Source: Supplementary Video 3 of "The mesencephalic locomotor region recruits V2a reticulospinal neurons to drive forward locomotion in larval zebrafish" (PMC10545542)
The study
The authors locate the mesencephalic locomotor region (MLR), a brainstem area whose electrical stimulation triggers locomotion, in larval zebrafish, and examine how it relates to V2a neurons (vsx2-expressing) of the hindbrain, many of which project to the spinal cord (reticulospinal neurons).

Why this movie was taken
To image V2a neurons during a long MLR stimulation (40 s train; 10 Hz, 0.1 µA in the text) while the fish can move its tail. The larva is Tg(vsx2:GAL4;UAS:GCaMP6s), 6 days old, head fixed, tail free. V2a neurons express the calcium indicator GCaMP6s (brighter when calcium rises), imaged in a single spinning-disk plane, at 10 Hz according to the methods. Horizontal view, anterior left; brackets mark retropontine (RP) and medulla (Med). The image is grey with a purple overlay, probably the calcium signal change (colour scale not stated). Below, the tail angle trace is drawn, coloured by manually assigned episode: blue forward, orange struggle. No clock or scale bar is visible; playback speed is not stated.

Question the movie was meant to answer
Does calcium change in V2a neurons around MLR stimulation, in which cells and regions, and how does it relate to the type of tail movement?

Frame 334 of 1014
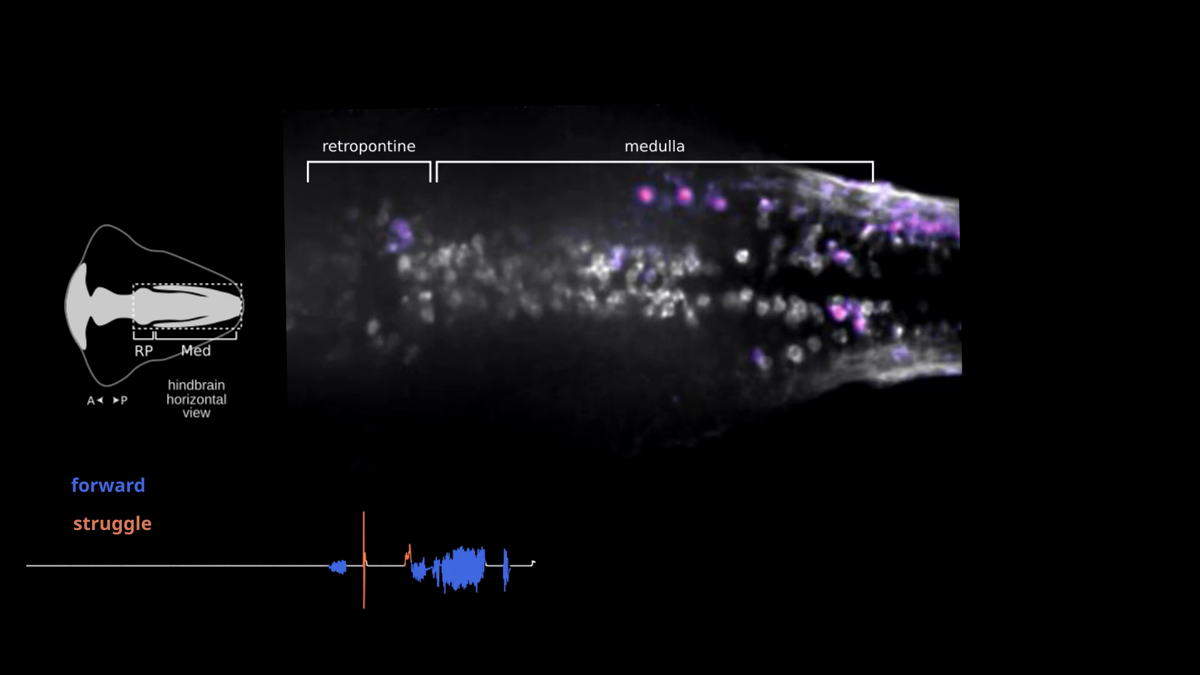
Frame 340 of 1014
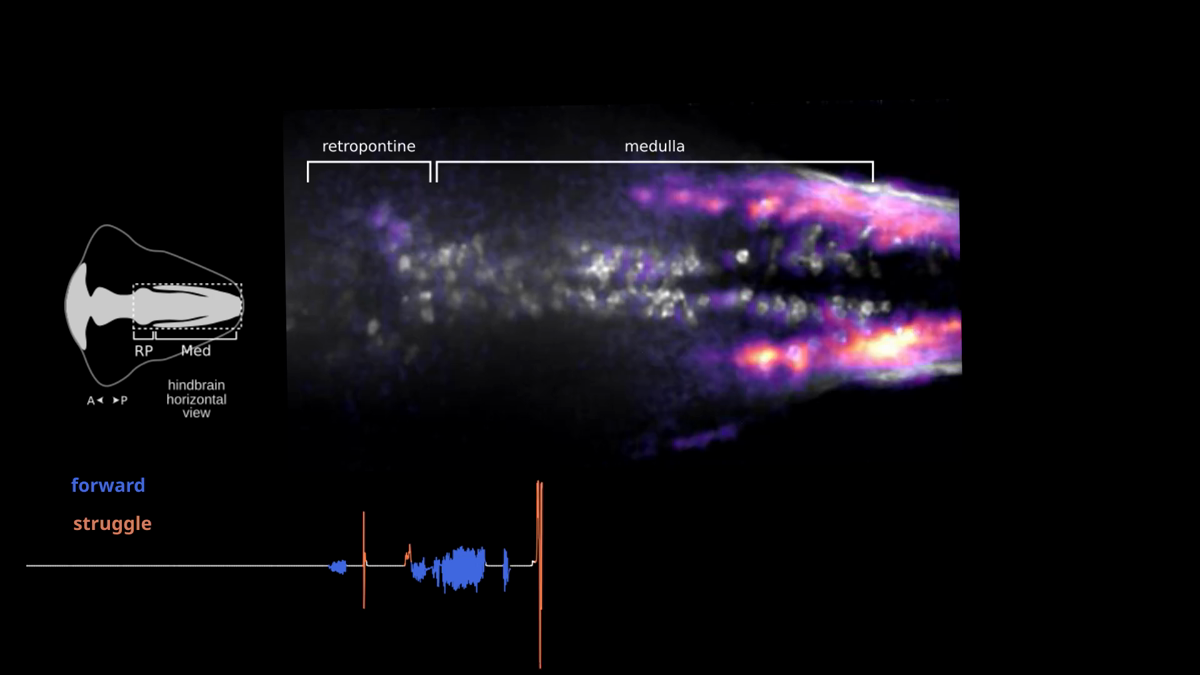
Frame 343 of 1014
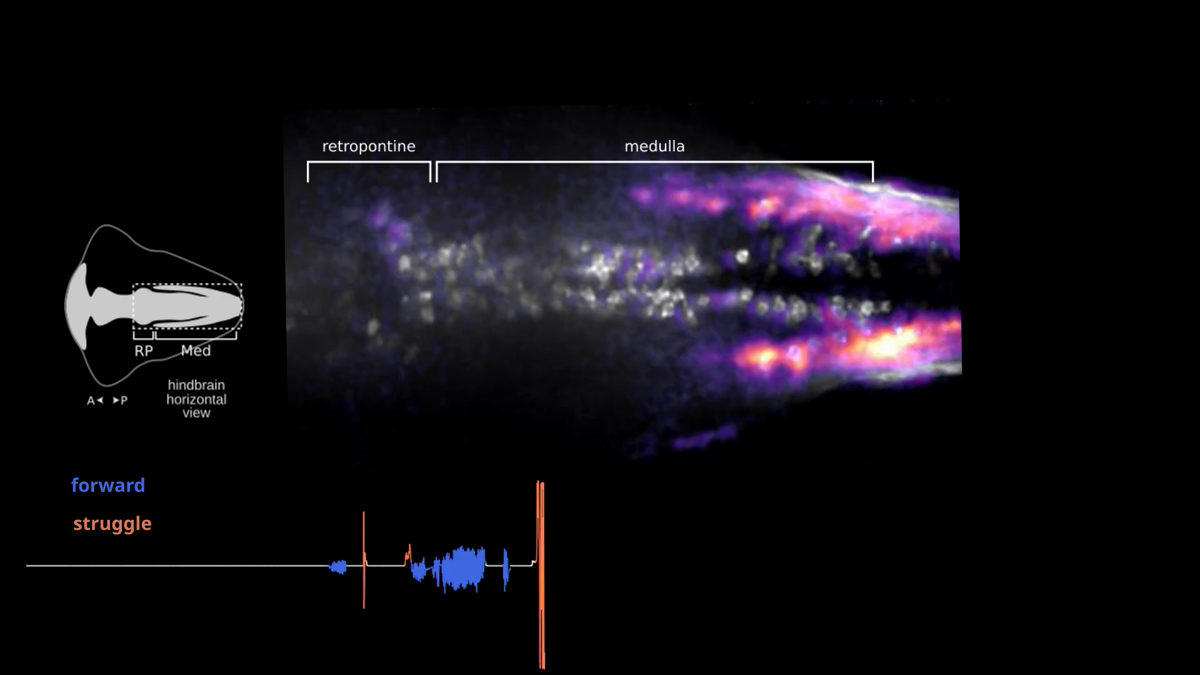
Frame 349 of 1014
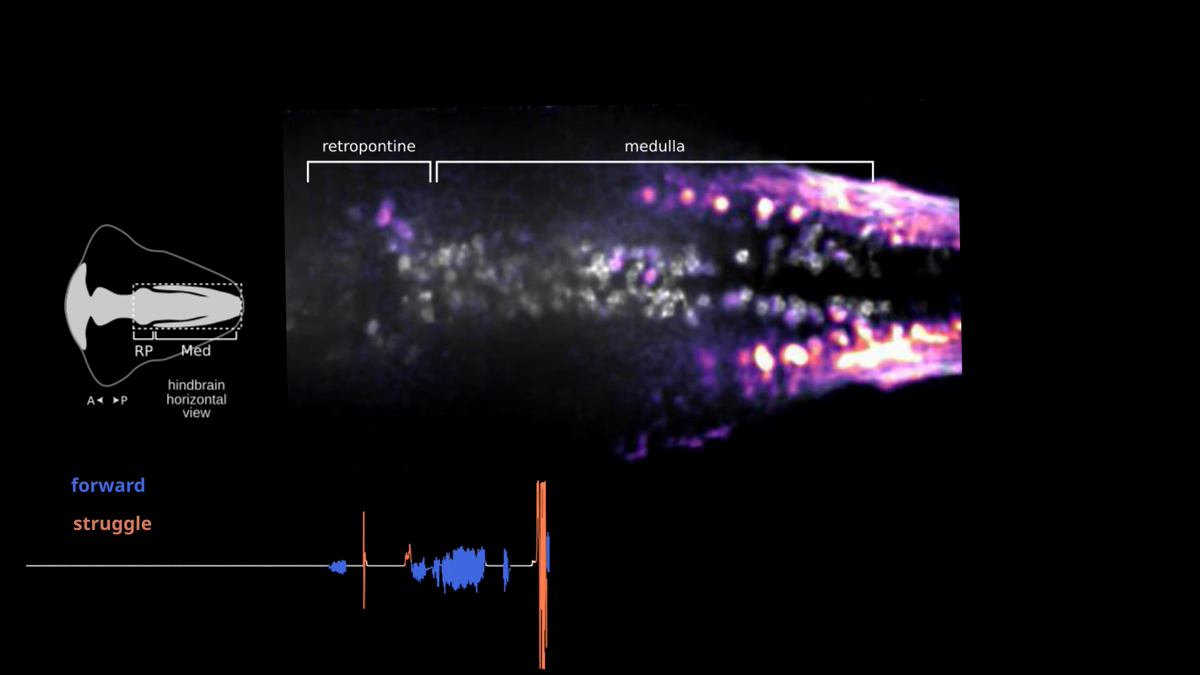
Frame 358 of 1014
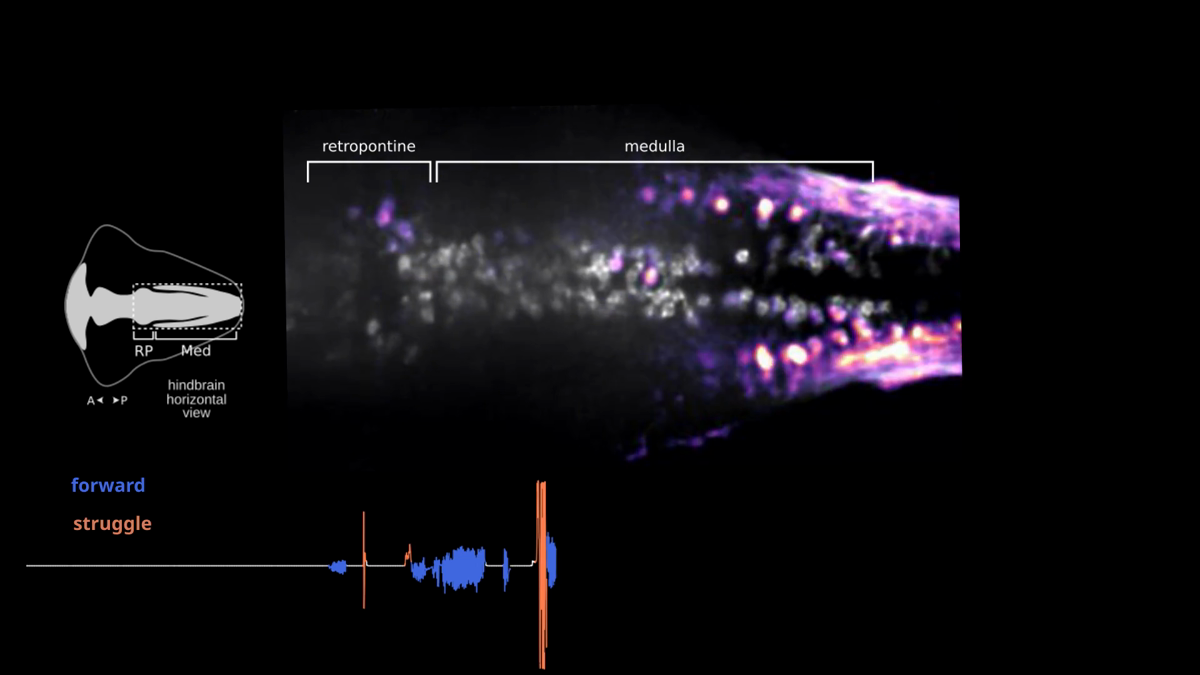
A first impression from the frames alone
A one-sided lateral row brightens cell by cell before the largest struggle, while the tail is nearly still. Seen: weak marking at 289, then separate somata brighten through 318 to strong marking at 334, spanning one brief forward bout and near-stillness, before the two-way struggle at 340. The medial forward cells fade at the same time, so a general rise is unlikely. Known: GCaMP6s lags firing, so firing could begin even earlier. Inference: slow preparatory or subthreshold build-up in a pool later used for struggling, possibly a threshold that triggers the struggle. Only one side builds although the struggle uses both. A similar but much shorter lead (an image or two) was noted before the last struggle.

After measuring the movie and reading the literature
A few struggle cells brighten before one struggle
In one fish larva under steady brainstem stimulation, about five side-lying hindbrain cells that sit in the rows used in struggling brightened one after another for up to about a second before the largest struggle, with the tail almost still for most of that time, but did so only weakly before one other struggle and not as a group before the remaining five.

The main limit first: this is one fish, seven marked struggles, no raw fluorescence, and no test of cause. Within that, a few lateral medullary V2a cells do brighten before the largest struggle, later than first described and not wholly in stillness.

I recovered overlay strength cell by cell, took episode times from the drawn tail trace, and then searched the lateral bands automatically. Of 16 upper-side peaks, 5 rose between frames 303 and 331; of 7 lower-side peaks, none did. One hand-placed spot on the lower side (R0) rose to 0.15 from frame 315, so the lead is mainly but perhaps not strictly one-sided. At frame 289 only L3 is marked, and that is left over from the preceding long swim. The front cell, L1, starts at about 301, inside a brief forward bout (297-305); L2 and L4 follow at about 321; the struggle starts at 332. At about 0.04 s per frame the leads are about 1.2 to 0.45 s.

The rise looks real: staggered onsets, round marks, other strong struggle cells dark until onset, and nine of eleven rest gaps flat. Focus and motion cannot be tested directly because the grey layer is static.

Its meaning is much weaker. The last struggle had a short, weak lead (3 of 16). The other five had none as a group (0-2 of 16). Small joint rises at 621-641 in a forward bout were followed by no struggle for at least 70 frames. L1 levels off and adds nothing during the struggle. Both led struggles follow a brief forward bout, and the tail makes a small step at 329-331. A threshold that triggers the struggle is therefore not supported; preparation, swim carry-over and hidden muscle tension remain open. That the same side led, with a first bend of the same sign, rests on two events.

The paper assigns lateral cells to a struggle cluster (map), and Fig 8d plots this trial with single traces climbing before the struggle band. I found no comment on it, and the recruitment measure subtracts the preceding 300 ms. Pujala and Koyama already showed lateral V2a recruitment in putative struggles; pre-movement ramps are known in larval hindbrain for saccades. What is left as new is a timing detail in a few cells of one fish. Onset-aligned averages over the paper's remaining fish, with muscle recording, would decide it.

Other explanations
1. Carry-over or response to forward swimming, in particular the brief bout: about 35%. For: L1 starts inside it; the last struggle also follows a brief bout (921-927); L1-L4 rise +0.07 to +0.10 in the bout from 610, and L3 +0.18 in the long bout, without a struggle close after. Against: L2, L4 and R0 start 10-16 frames after the bout ends; the brief bout 497-514 gives almost nothing before 519; the swim-related rises are smaller than the +0.35 to +0.38 of L1 and L2.

2. Unseen muscle co-contraction, fin, jaw or eye movement, or sensation of agarose or stimulus: about 25%. For: small tail step at 329-331; tail angle cannot show axial tension. Against: trace flat from 306 to 312 and nearly so to 328 while L1 is high. Not testable in this movie.

3. Focus shift or brain movement: about 8%. For: single plane; grey layer essentially static, so raw motion cannot be tested; smearing is obvious at 339-343. Against: neighbours differ, onsets are staggered, marks stay round.

4. Temporal filtering or display scaling: about 3%. The paper uses a 3-step running filter, and low-pass for plots. Against: other strong struggle cells are dark until onset.

5. Threshold build-up triggering the struggle: about 6%. Needs graded ramps before most struggles; the count is 1 clear and 1 weak of 7.

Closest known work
Nearest opened: PMC6449084 (Pujala & Koyama 2019). Lateral early-born caudal-hindbrain V2a neurons are recruited in putative struggles and escapes, on the side of strong motor activity; medial late-born ones in weak swims. Same: cell place, struggle link, side, medial/lateral switch. Differs: paralysed fish, sensory stimuli; the passages read describe no activity before struggle onset. Left as new: only the lead of a few cells before one (weakly two) struggles in one fish.

PMC8260785 (opened): hindbrain cells rise seconds before spontaneous saccades; many events and lesions. Same kind of phenomenon; other cells and movement.

PMC4841782 (opened): ARTR activity 1 s before a turn predicts direction; struggles excluded.

PMC10545542 (source, opened): plots the traces; no comment on the lead found.

PMC3752323 (listing only): spinal projection cells and the first bend of turns. 

No paper on pre-struggle V2a activity appeared in the searches.

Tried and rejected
Raw chroma as the signal (not monotonic: white and yellow read low); replaced by colour-map inversion. First tip fit gave wrong frame numbers; refitted and checked against drawn frames. Rejected: start at 289; a filter smear; a lateral rise in every pause (9 of 11 flat). Not upheld: the claim that such rises occur only before struggles (small joint rise at 621-641). Weakened: the opposite-side exception, which depends on one hand-placed spot (R0) and is missed by the automatic search. Not possible: motion and focus test in raw pixels (grey layer static), other fish, causal tests. Bright medial cells clip.

